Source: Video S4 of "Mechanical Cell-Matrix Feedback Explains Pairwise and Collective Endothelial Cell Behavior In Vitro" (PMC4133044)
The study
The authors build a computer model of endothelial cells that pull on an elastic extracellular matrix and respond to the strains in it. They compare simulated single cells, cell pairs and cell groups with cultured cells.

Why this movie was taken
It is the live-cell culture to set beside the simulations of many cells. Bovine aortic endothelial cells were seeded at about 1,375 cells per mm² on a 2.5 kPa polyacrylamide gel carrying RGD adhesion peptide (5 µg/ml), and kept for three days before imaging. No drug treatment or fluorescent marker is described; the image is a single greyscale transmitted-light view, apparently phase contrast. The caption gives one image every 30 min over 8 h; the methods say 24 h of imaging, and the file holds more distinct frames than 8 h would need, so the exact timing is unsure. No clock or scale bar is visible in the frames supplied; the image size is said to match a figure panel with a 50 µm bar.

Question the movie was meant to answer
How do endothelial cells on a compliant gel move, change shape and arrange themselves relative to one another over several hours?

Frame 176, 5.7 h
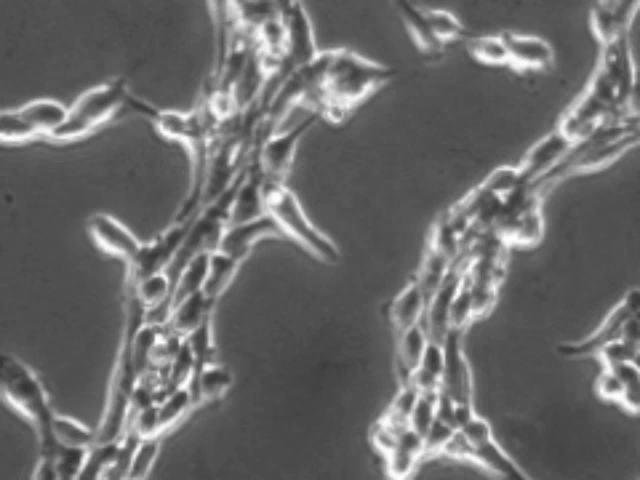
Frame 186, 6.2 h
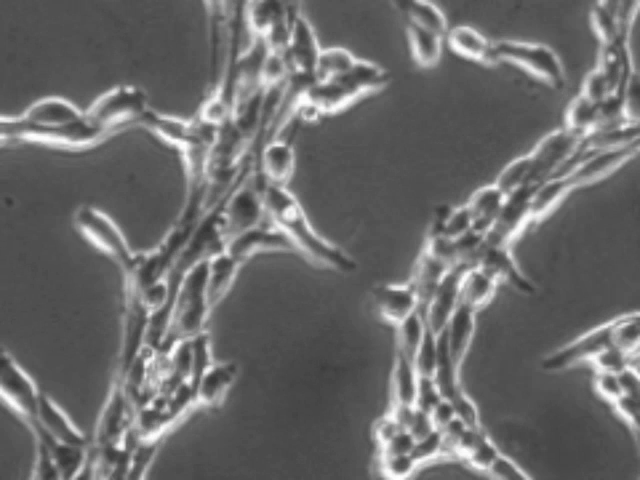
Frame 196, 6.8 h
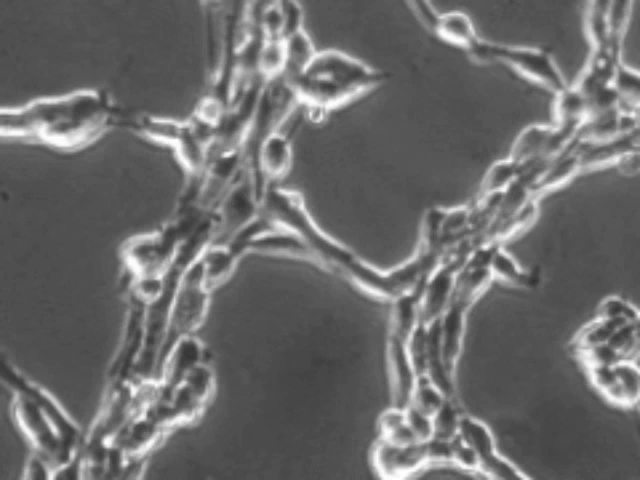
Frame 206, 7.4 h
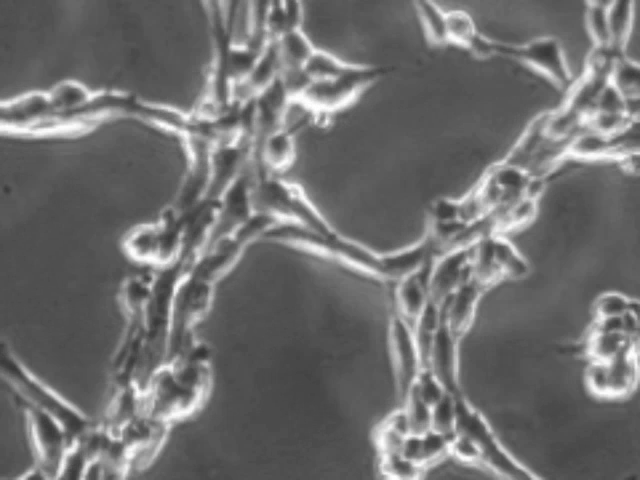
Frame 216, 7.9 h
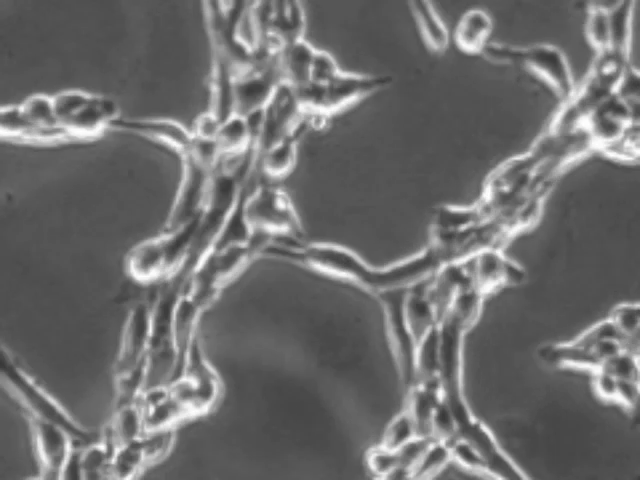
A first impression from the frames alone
A pioneer cell starts the bridge and a follower keeps it. The frames show the arm cell, with a bright inclusion, crossing first. A second margin cell spreads along its underside from 6.2 h, becomes the main lower strand by 7.4 h, and spans the gap at 7.9 h while the first cell is a compact body at the root. The connection survives loss of its builder. Inference: the first cell may act as a temporary scaffold or lay down matrix, separating exploration from maintenance. A strain-only account would need cell-on-cell tracking as well.

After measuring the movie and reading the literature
Bridge-starting cell retreats; the bridge still holds
In one bridge between two cords of endothelial cells on a soft gel, the cell that reached out from the left drew back within about an hour while the link stayed intact, but the images cannot show which cell took over.

The test that would decide this finding cannot be run: the cells carry no label, so no part of the bridge can be assigned to a cell with certainty. What follows concerns one bridge, seen in five images, with the handover in three.

Endothelial cells on a soft gel gather into cords and throw bridges across gaps. The first reader proposed that a pioneer crosses, a follower spreads beneath it, and the pioneer withdraws, leaving the follower to keep the link. The movie has only 15 different images, half an hour apart by Fig 5D.

Part of this is seen. A left-cord cell with a bright inclusion pushes out an arm, its tip gaining about 9 and 12 um in two intervals. In the last image a cell with such an inclusion is a compact triangle at the root, and the bridge is unbroken. The inclusion varies in clarity, so that it is the same cell is likely rather than proven. A second left process runs beneath and touches the joint by frame 206.

A solo crossing is not supported. After drift correction with the gel texture, the arm tip at frame 186 and the deepest dark node of the span at 196 lie 1.3 um apart, a match expected by chance about one time in twenty. A bud from the right cord was reaching across just before, and the authors mark both sides with arrows. Two cells meeting is the simplest reading. The node then shifts about 10 um back, and the taper lies about 17 um further back at the end.

Some measurements go against this. The bright bar beside the node is no stronger than bumps within the arm itself, and stronger breaks lie further right. The middle of the span could be a separate cell, perhaps the proposed follower. The bright lower strand at 206, however, is largely a phase halo, and the second cell is not shown to span the gap.

The scaffold and matrix-track ideas are untested. The left bridge in the same field broke, re-formed and stayed joined in five of five images without an obvious follower, a single weak counterexample.

Leaders that turn back and tips that are replaced are known from tracked aortic sprouts and arise in models with no special leader. The source paper shows this bridge joining but stops at 6 h. What is left is one unlabelled case in which a link on a soft flat gel outlasts the withdrawal of its starter. Two-colour membrane labels imaged every few minutes would tell who owns the span.

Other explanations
1) Arm crosses or nearly crosses, then the second left cell takes over the middle or all of the span (0.25). FOR: second process reaches the joint by 206; segment between the node and the break at x=377 (206) and between x=307 and 363 (216) could be its body. AGAINST: arm tip did not advance 186->196 if the node is its end; at 196 the second process ends near x=300-308 before a bright gap, 137; neck near x=308 at 216.
2) Arm cell still forms the span and only its inclusion or nucleus moved (0.1). AGAINST: taper ends near x=299 and both halos of the span begin near x=308.
3) Exchange or division between images (0.05): not excluded; none seen.
Separate from these, a scaffold or matrix track is untested. The left bridge, re-formed by image 176, stays joined in 5 of 5 images 176-216 with no obvious follower: 1 bridge, unlabelled, so only weak evidence that a follower is not always needed. It also broke earlier, by frame 126-132.

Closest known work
Nearest: PMC6594931 (opened, passages): tracked mouse aortic sprouts; tip cells replaced several times in 36 h, some leaders U-turn to the base. Same: a leading cell retreats while others keep the branch. Differs: 3D collagen with VEGF, sprouts, labelled nuclei; no bridge between two cords. Left as new: only the setting, one unlabelled bridge on a 2D soft gel after it has joined.
PMC4133044 (source, opened): same bridge, two-sided joining; not followed past 6 h. PMC4654812 (passages): tip overtaking as a side effect in cellular Potts models. PMC7387577 (review, passages): tip cell anastomosis and replacement of arterial by venous cells after connection in zebrafish. PMC6119192 and PMC4401640 (abstracts only): endothelial cells move along one another by junction-based lamellipodia; vessel regression as anastomosis in reverse.

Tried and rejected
Whole-frame and speck-window drift (inconsistent), replaced by gel texture. Automatic tip at 216 caught a neighbouring strip, 20.2 um; replaced by a narrow hand-placed window, 17.3 um. Trace of frame 190 left the arm; re-run on the shaft in a check, where traces of images 156-166 partly wander. The bright bar as proof of a cell boundary: dropped, not specific. S3 as a replicate: no identities.

